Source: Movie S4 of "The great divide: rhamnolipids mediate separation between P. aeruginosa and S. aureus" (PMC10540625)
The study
The authors grow Pseudomonas aeruginosa on soft-agar swarming plates, where it spreads outward as branches of densely packed cells called tendrils, and test how swarms interact with other bacteria or molecules spotted nearby. They image the swarm and the transparent surfactant it secretes (rhamnolipids and their precursors).

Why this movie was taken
Wild-type P. aeruginosa was spotted at the plate centre and the ΔrhlAB mutant, which cannot make rhamnolipids, at six satellite positions on a 5.8 cm circle. Left: IRIS, a label-free view of the plate surface reflecting a projected grid of white squares; the blurred light/dark grid is this reflection, and surface relief distorts it. Right: differential IRIS, the absolute difference between images 30 min apart; bright means changed. Greyscale, no stain. 10 cm Petri dish at 37 °C, one image every 30 min for 18 h after inoculation; no printed clock or scale bar.

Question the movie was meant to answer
How do the surfactant layer and the tendrils of the central swarm behave when they come near colonies that make no rhamnolipids?

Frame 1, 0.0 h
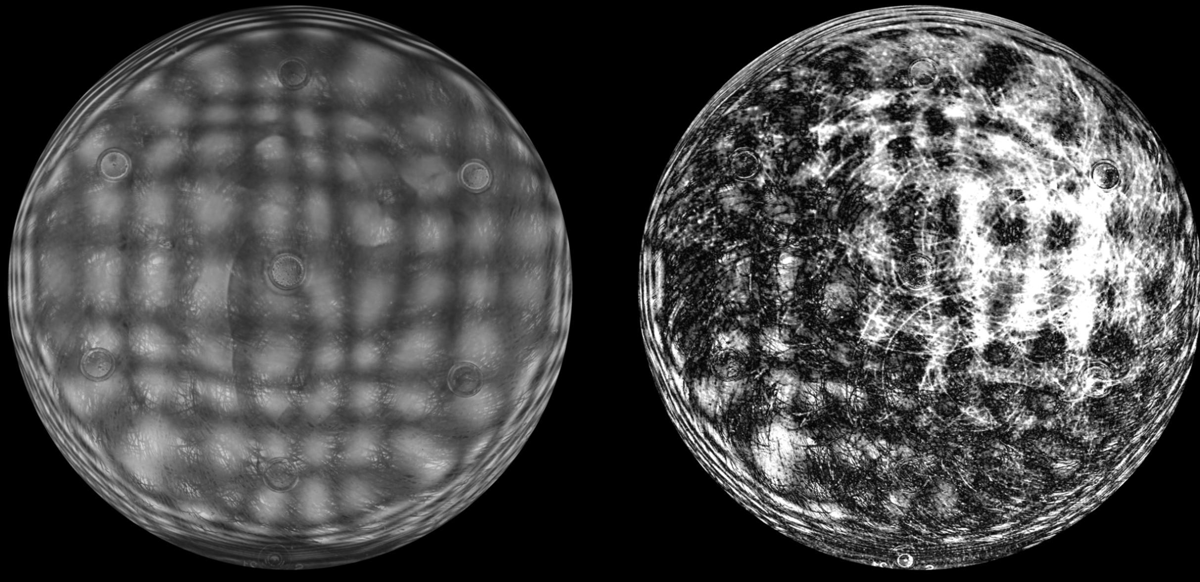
Wild-type Pseudomonas aeruginosa sits at the plate centre, ringed by six ΔrhlAB spots; all seven inocula appear as small circular marks. In the wild type, swarming normally begins once cells have multiplied enough for quorum sensing to switch on rhlAB. RhlA makes the lipid precursors (HAAs) and RhlB adds the first rhamnose to form rhamnolipids. These surfactants lower surface tension, so a thin film spreads ahead of the cells, and flagellated cells follow as dense tendrils, probably helped by surface-tension gradients. The ΔrhlAB cells lack both products, but should still grow, consume nutrients and release other signals. The experiment therefore asks whether the wild-type film and tendrils cross, avoid or engulf neighbours that push back with no surfactant of their own.

For now the bacteria are in the pre-swarming stage: freshly placed, too few to build a visible film or branch. No tendril leaves the centre, and no film edge surrounds it. The strong difference signal on one half of the plate is not centred on any colony. The difference view covers the half hour that follows each plate image, and over this one the whole plate hazes over, so the signal is probably transient fogging rather than surfactant.

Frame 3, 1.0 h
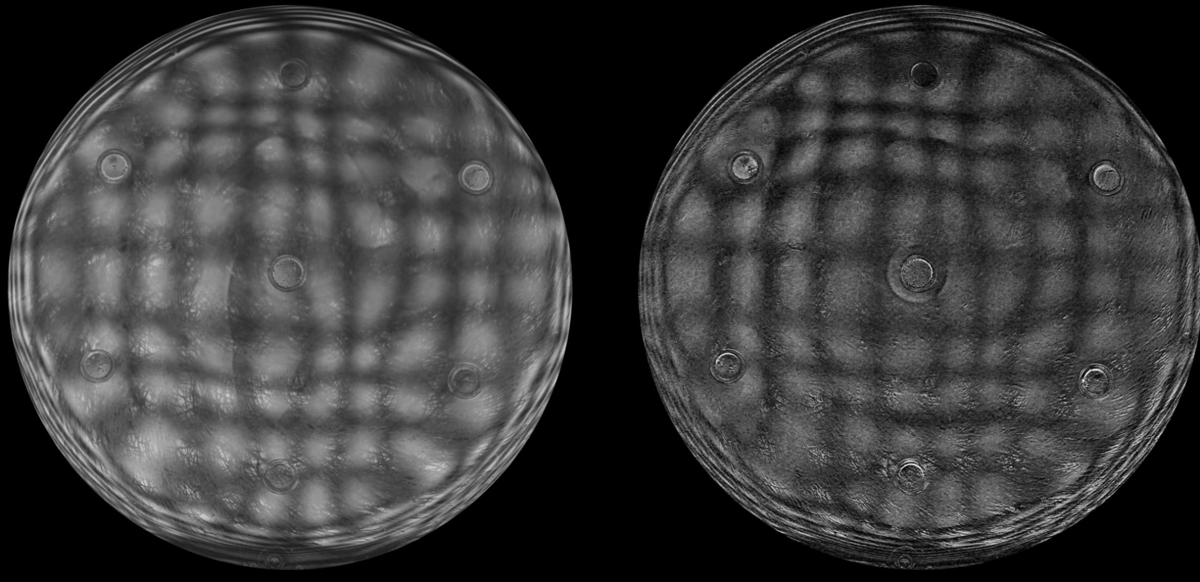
The bacteria are still in the pre-swarming lag, and only the inoculum spots themselves are changing. All seven now stand out as rings in the difference view, as expected if the drops are soaking into the agar and their rims are relaxing; cell growth probably contributes little after one hour.

The wild type differs in one way: a narrow halo, brightest on one side, surrounds the central spot, while the ΔrhlAB spots show only tight rims. This could be the first surfactant film. Because it is too early for much new quorum-induced synthesis, rhamnolipids carried over in the inoculum, or simply a different drop spreading, are also plausible. The halo must keep widening to count as a film front. No tendrils have formed.

The haze over the plate has cleared, and the remaining plate-wide grid in the difference view is a brightness change, not a film.

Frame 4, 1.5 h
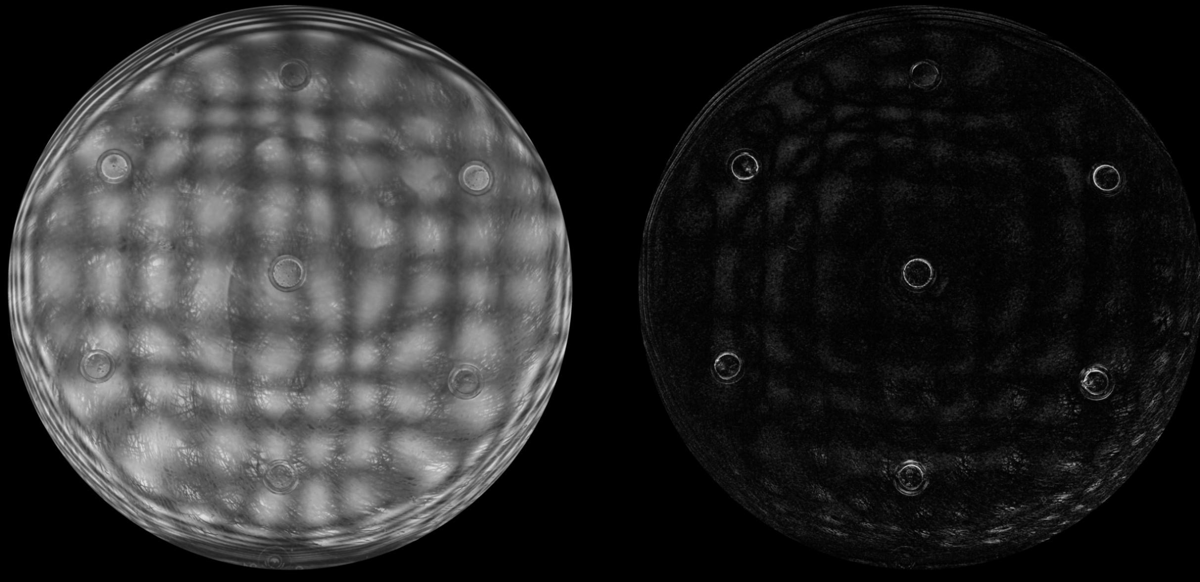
The wild type is still in the pre-swarming lag, with no sign of a spreading surfactant film. The halo around it has almost vanished from the difference view, leaving only a faint patch on one side. Because that view shows only change, whatever made the halo has nearly stopped moving or was a one-off event. This fails the widening test I set earlier and favours a brief spread of drop liquid or carried-over surfactant over the start of sustained rhamnolipid secretion.

Change is now concentrated at the rims of all seven spots, wild type and ΔrhlAB alike, so it does not need rhamnolipids. The drops are probably still soaking in and settling, with early growth perhaps contributing where cells collected at the edge. At 37 °C the cells could have divided only a few times, probably too few for a strong quorum response. No tendrils have emerged. The plate-wide grid signal has faded sharply, consistent with the fogging having cleared.

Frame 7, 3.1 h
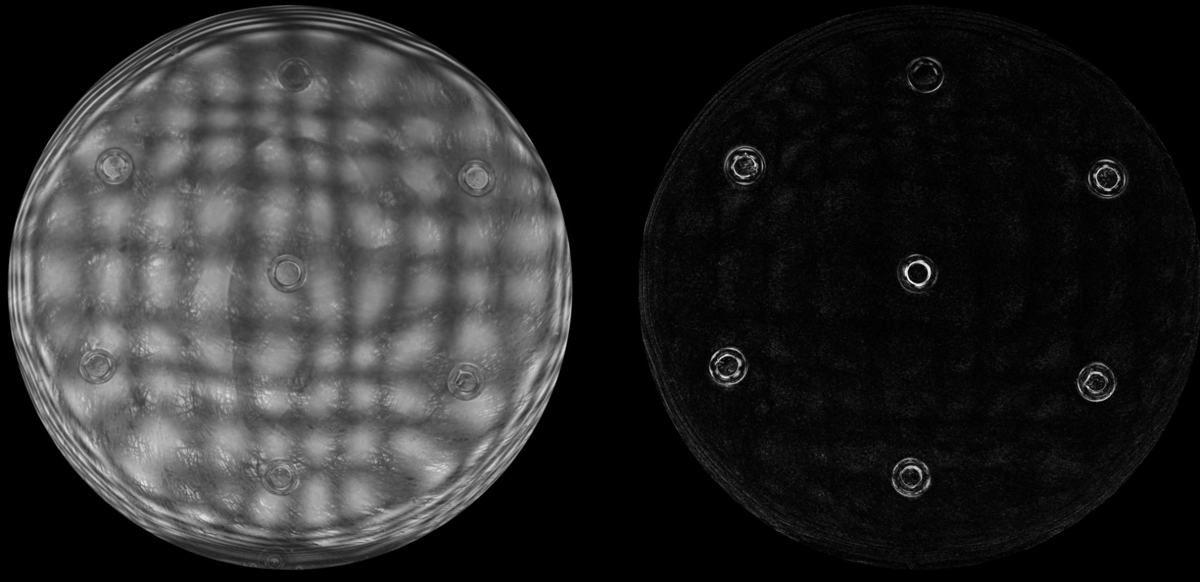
All seven colonies have probably begun to grow, while the wild type still shows no surfactant film. The change at their rims has strengthened steadily since about 2 h, whereas a soaking or settling drop should fade, so my earlier settling explanation now looks too weak. The rims are thickening inward: at every spot the outer edge stays nearly in place while the inner ring closes toward the centre, narrowing by roughly a fifth since 1 h. Cells left at the drop edge by drying are probably multiplying there and drawing water from the agar osmotically. This view responds to surface slope, so it cannot separate added cells from added fluid.

The ΔrhlAB colonies change as much as the wild type in kind, so this step does not need rhamnolipids. The wild type differs in having the brightest, thickest and smoothest inner ring, which may reflect faster build-up or early surfactant smoothing its edge; inoculum differences could do the same. Beyond the colonies the agar is quiet: no front is advancing, no tendrils have formed, and the earlier halo has not returned.

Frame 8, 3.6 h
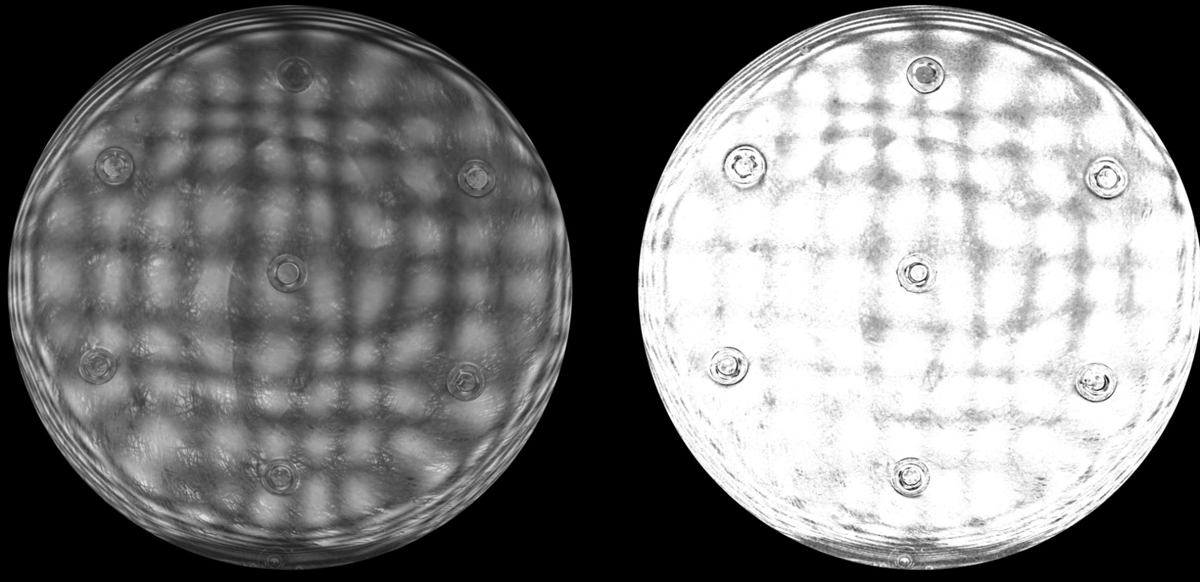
All seven colonies continue the same slow step: in the plate view their thickened rims keep closing inward over the bare middle while the outer edges hold, and the wild type has neither a surfactant film nor tendrils. Wild type and ΔrhlAB alike do this, so it still needs no rhamnolipids and probably reflects growth with water drawn from the agar.

The plate-wide burst in the difference view is not a biological response. The plate here is as bright as half an hour earlier; the burst comes from the whole plate becoming about half again as bright over the half hour that the difference view covers, with the reflected grid in place and undistorted. A rhamnolipid film would instead start at the wild type, advance behind an edge and bend the grid locally. The dark rings at the colonies in the difference view therefore cannot be read as growth stopping or reversing. The wild type is probably still building toward the density at which quorum sensing raises rhlAB expression, which this interval cannot test.

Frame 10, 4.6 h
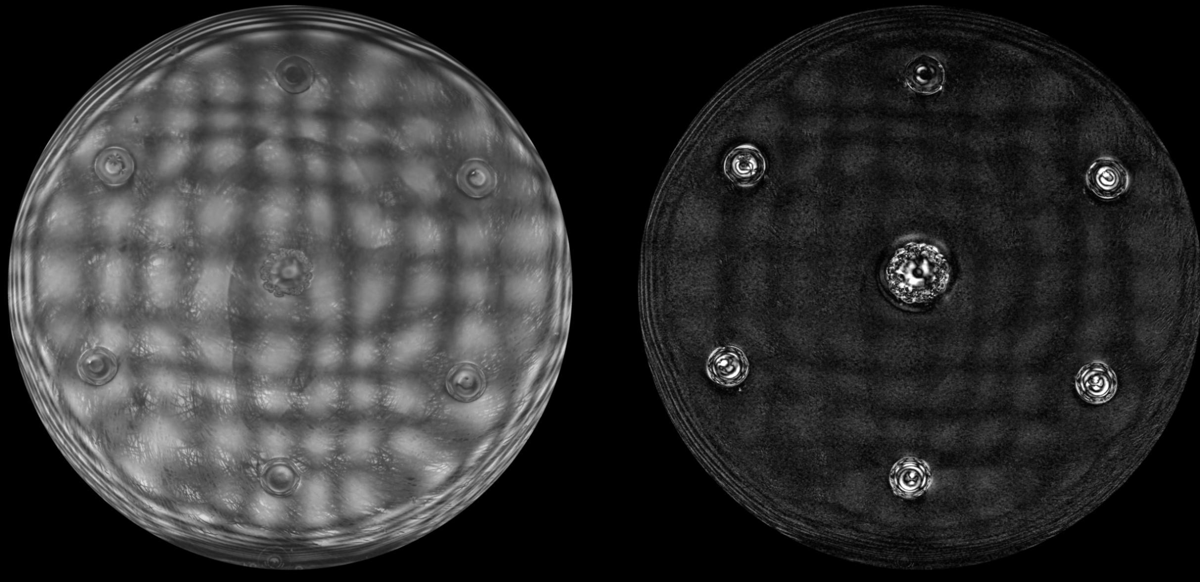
The wild type has now broken away from the pattern it shared with the mutants and begun to spread, the first difference in this movie that fits rhamnolipid production. Just beforehand its thickening rim had nearly closed over its centre, as in the mutants. By 4.6 h it has pushed past the old outer ring, most raggedly on one side, forming a rough, scalloped disc roughly 1.3 times as wide; the difference view, covering the half hour that follows, carries it to about 1.5 times. The cells and the fluid they draw from the agar are probably advancing together as surfactant lowers the resistance at the rim, though the speckled relief cannot separate the two.

A smooth, narrow band of change hugs the disc. It may be the first surfactant film, or just a wetting slope at the edge; it must travel outward to count as film. No tendrils have formed.

The ΔrhlAB colonies keep their outlines while their rims close inward, with concentric rings suggesting growth and doming in place. With the plate brightness back to its earlier level, this confirms that growth continued through the brief brightening.

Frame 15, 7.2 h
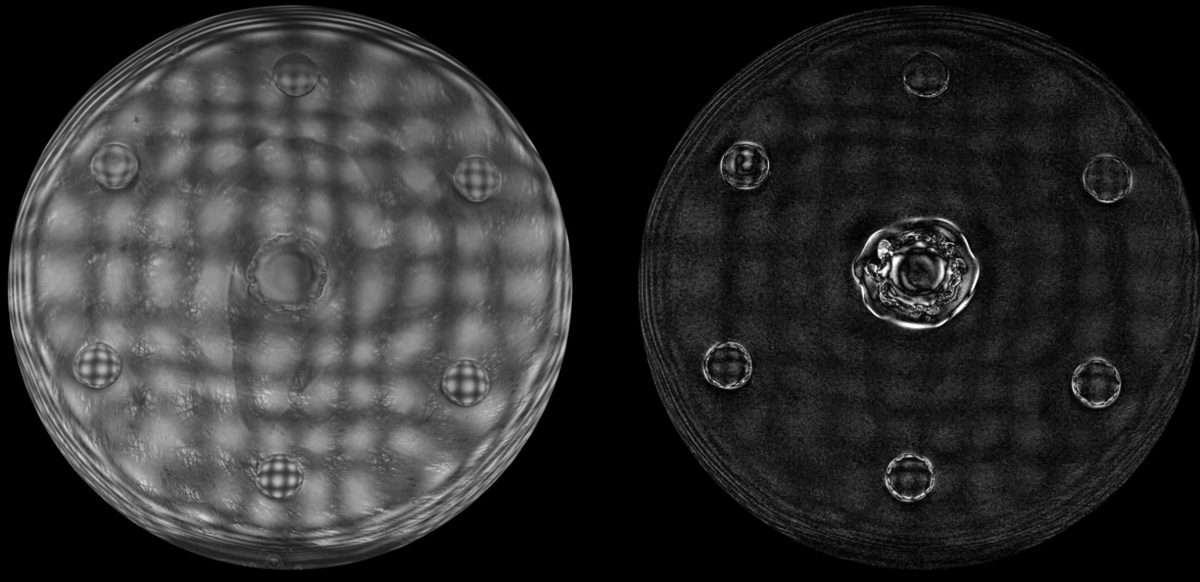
The wild type is now at the point of releasing a surfactant film. At 7.2 h its rough disc still carries only a faint band just outside its edge, which has crept outward with it. Over the half hour that the difference view covers from here, a sharp, gently lobed front appears about 2 mm ahead of that edge. This meets my test of outward travel, and no ΔrhlAB colony makes such a front, so rhamnolipids or HAAs probably drive it. The abruptness suggests secretion passed a threshold for wetting the agar, plausibly after quorum-induced rhlAB expression. Cells probably remain mostly in the slower, rough zone; no tendrils have formed.

The ΔrhlAB colonies turned one after another into smooth domes, each reflecting a miniature grid, while their radius grew by about a quarter. They have probably grown and drawn up water, but without surfactant the fluid stays beaded behind a steep rim. The wild type's centre also smoothed but lacks that miniature grid, consistent with a flatter, spreading layer. The film is still far from all six satellites, so their interaction remains untested.

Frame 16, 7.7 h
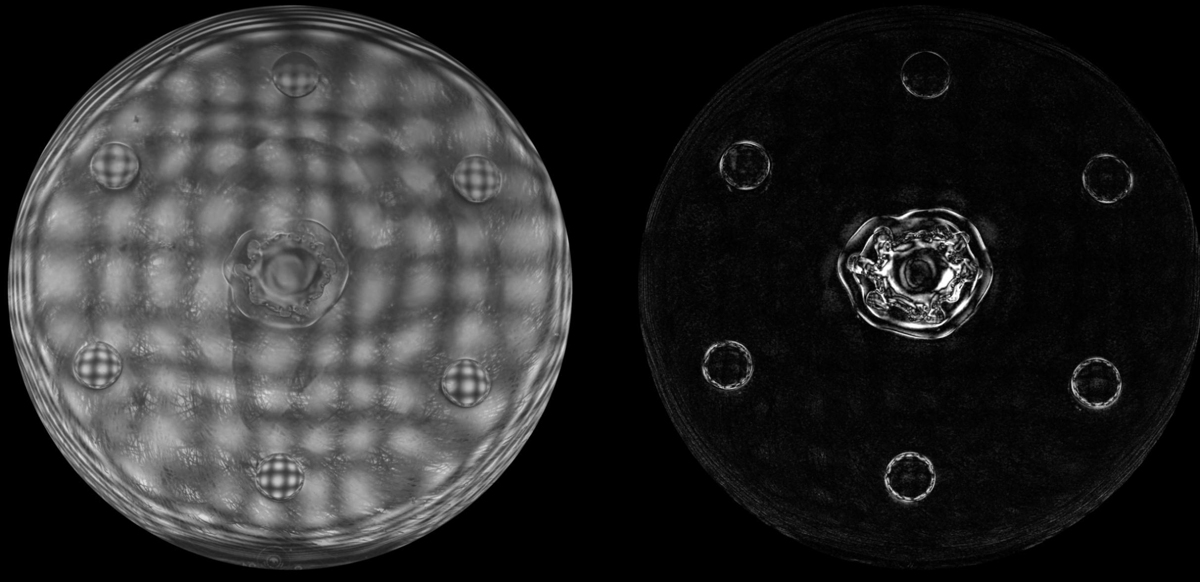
The wild type is now spreading in two layers: a surfactant film in front and, behind it, a cell-rich edge beginning to break into lobes. The film front has moved outward all round by roughly 2 mm in half an hour, leaving nested bands at its old and new positions. This continued travel strengthens the rhamnolipid/HAA interpretation. Inside it, the rough zone pushes out several blunt, rounded lobes, most clearly on the left, where they reach about as far as the earlier film front.

These may be the first tendril buds. Cells and fluid probably advance fastest where the rim first gives way, and surface-tension gradients may then amplify those bulges; uneven cell density could also seed them. They must lengthen into branches to count as tendrils.

The ΔrhlAB colonies stay domed and change mainly at their rims, so growth or water uptake probably continues without spreading. The film remains well short of them, with only a faint disturbance just beyond its edge, perhaps slight agar deformation.

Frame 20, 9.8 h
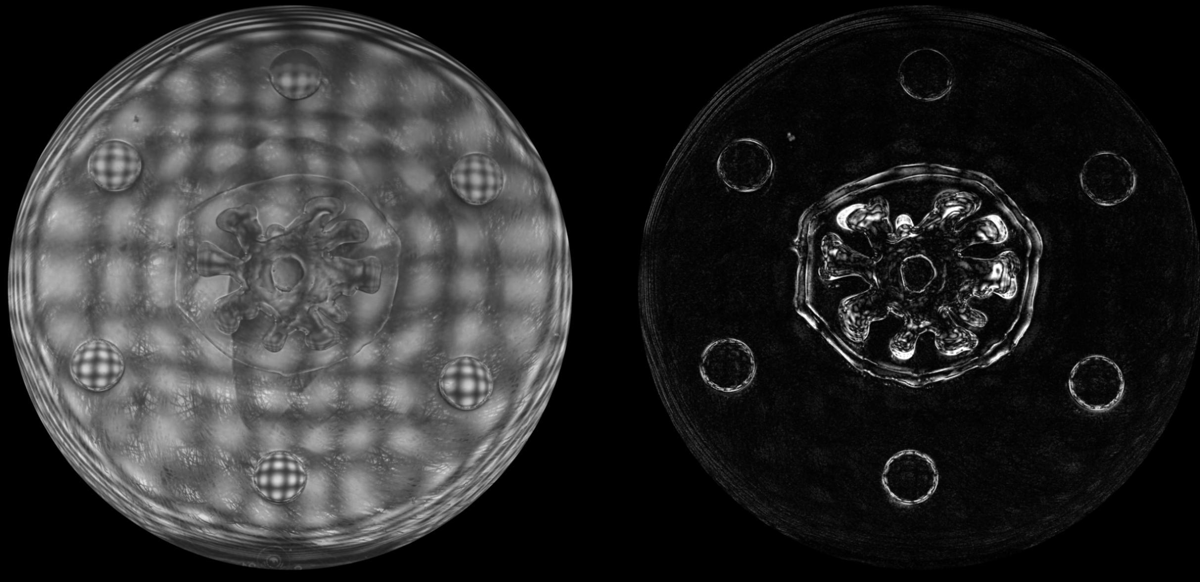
The wild type has entered true swarming: the blunt lobes have lengthened into about nine rounded tendrils, so they pass my branch test. Lobes on the upper and left flanks elongated first and those below followed, with a late bud now emerging in the wide gap at the top. Change is concentrated at the tendril tips while the bases and colony centre quieten, so expansion occurs mainly at the tips, probably fed by motile cells and fluid from behind as well as division. The gaps remain smooth; neighbouring tendrils probably stay apart because surfactant from each weakens the surface-tension gradient between them.

The surfactant film keeps a steady pace, roughly 1.5–2 mm per half hour, and has become somewhat angular, perhaps catching locally on the agar. It slowly outruns the tips, so tendrils advance over agar already covered by film.

The ΔrhlAB colonies remain domed and confined. The front shows no clear deflection toward or away from them, but about a centimetre of bare agar still separates them.

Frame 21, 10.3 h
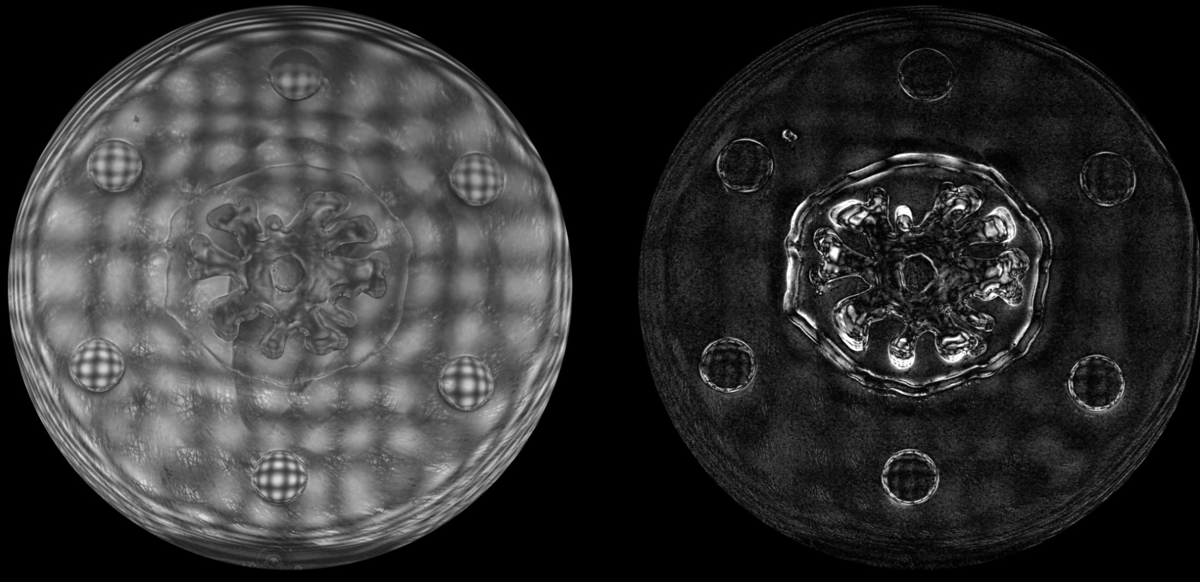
The wild-type swarm continues its two-layer expansion. Its tendrils lengthen at the tips by roughly 1.5 mm, while the surfactant film advances about 1.5–2 mm, so the tips nearly match it. The late bud at the top is also growing outward, while the bays between tendrils stay open, consistent with my idea that surfactant released by neighbours keeps them apart.

Some tips are now dividing: the right-hand tendril shows a deeper cleft, and one at the lower right has a clearer side knob. As a tip widens, its centre probably slows relative to its flanks, letting small bulges grow into branches.

The film front keeps its angular corners as it moves, so local agar resistance probably persists in its shape. The faint plate-wide signal is a small brightness shift, not film. The ΔrhlAB colonies stay domed and confined; with the nearest about 7 mm away, neither film nor tendrils visibly turn toward or away from them.

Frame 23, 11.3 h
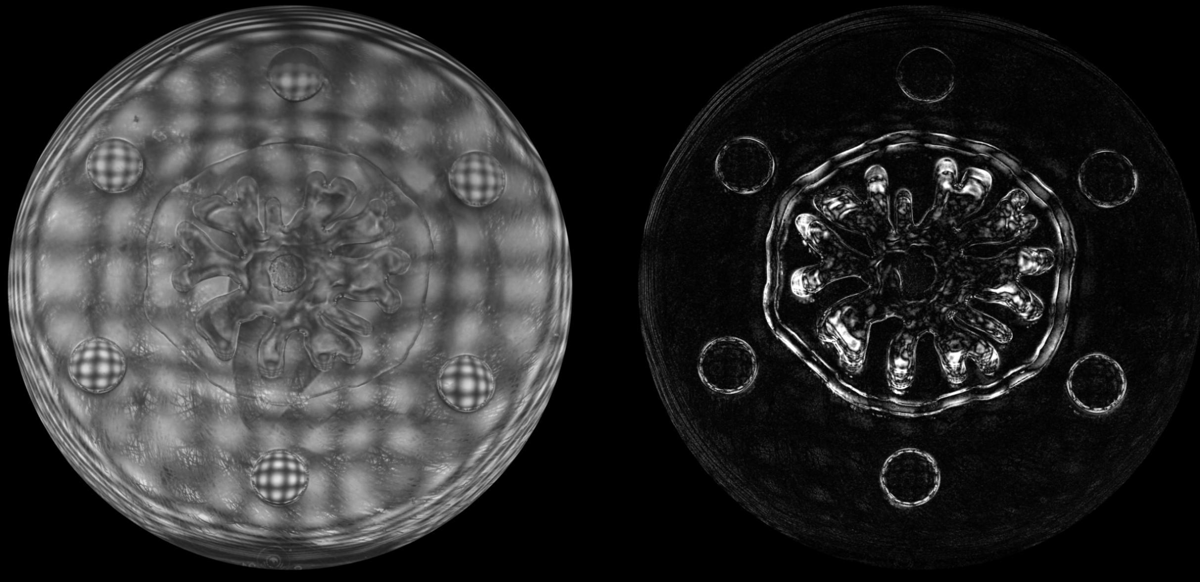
The wild-type swarm is multiplying its tendrils by tip splitting while its surfactant film keeps pace ahead. The right-hand cleft has opened into two diverging branches, the upper-right tendril has become a Y, and the lower-right side knob is now a separate narrow finger. About nine tendrils have become roughly fourteen tips. This supports my idea that a widened tip lets its flanks outrun its centre, filling space as the perimeter grows.

The late bud at the top advanced more slowly than its neighbours and changes less at its tip. Flanking branches probably shield it by enriching the surfactant ahead of it or drawing off cells and fluid.

The film and leading tips each advanced roughly 3 mm, so the tips are no longer falling behind. The ΔrhlAB colonies still change mainly at their rims. The nearest lie only about 4 mm from the film, which shows no clear local slowing or bending; its straight facets predate this approach, so they are not good evidence of repulsion.

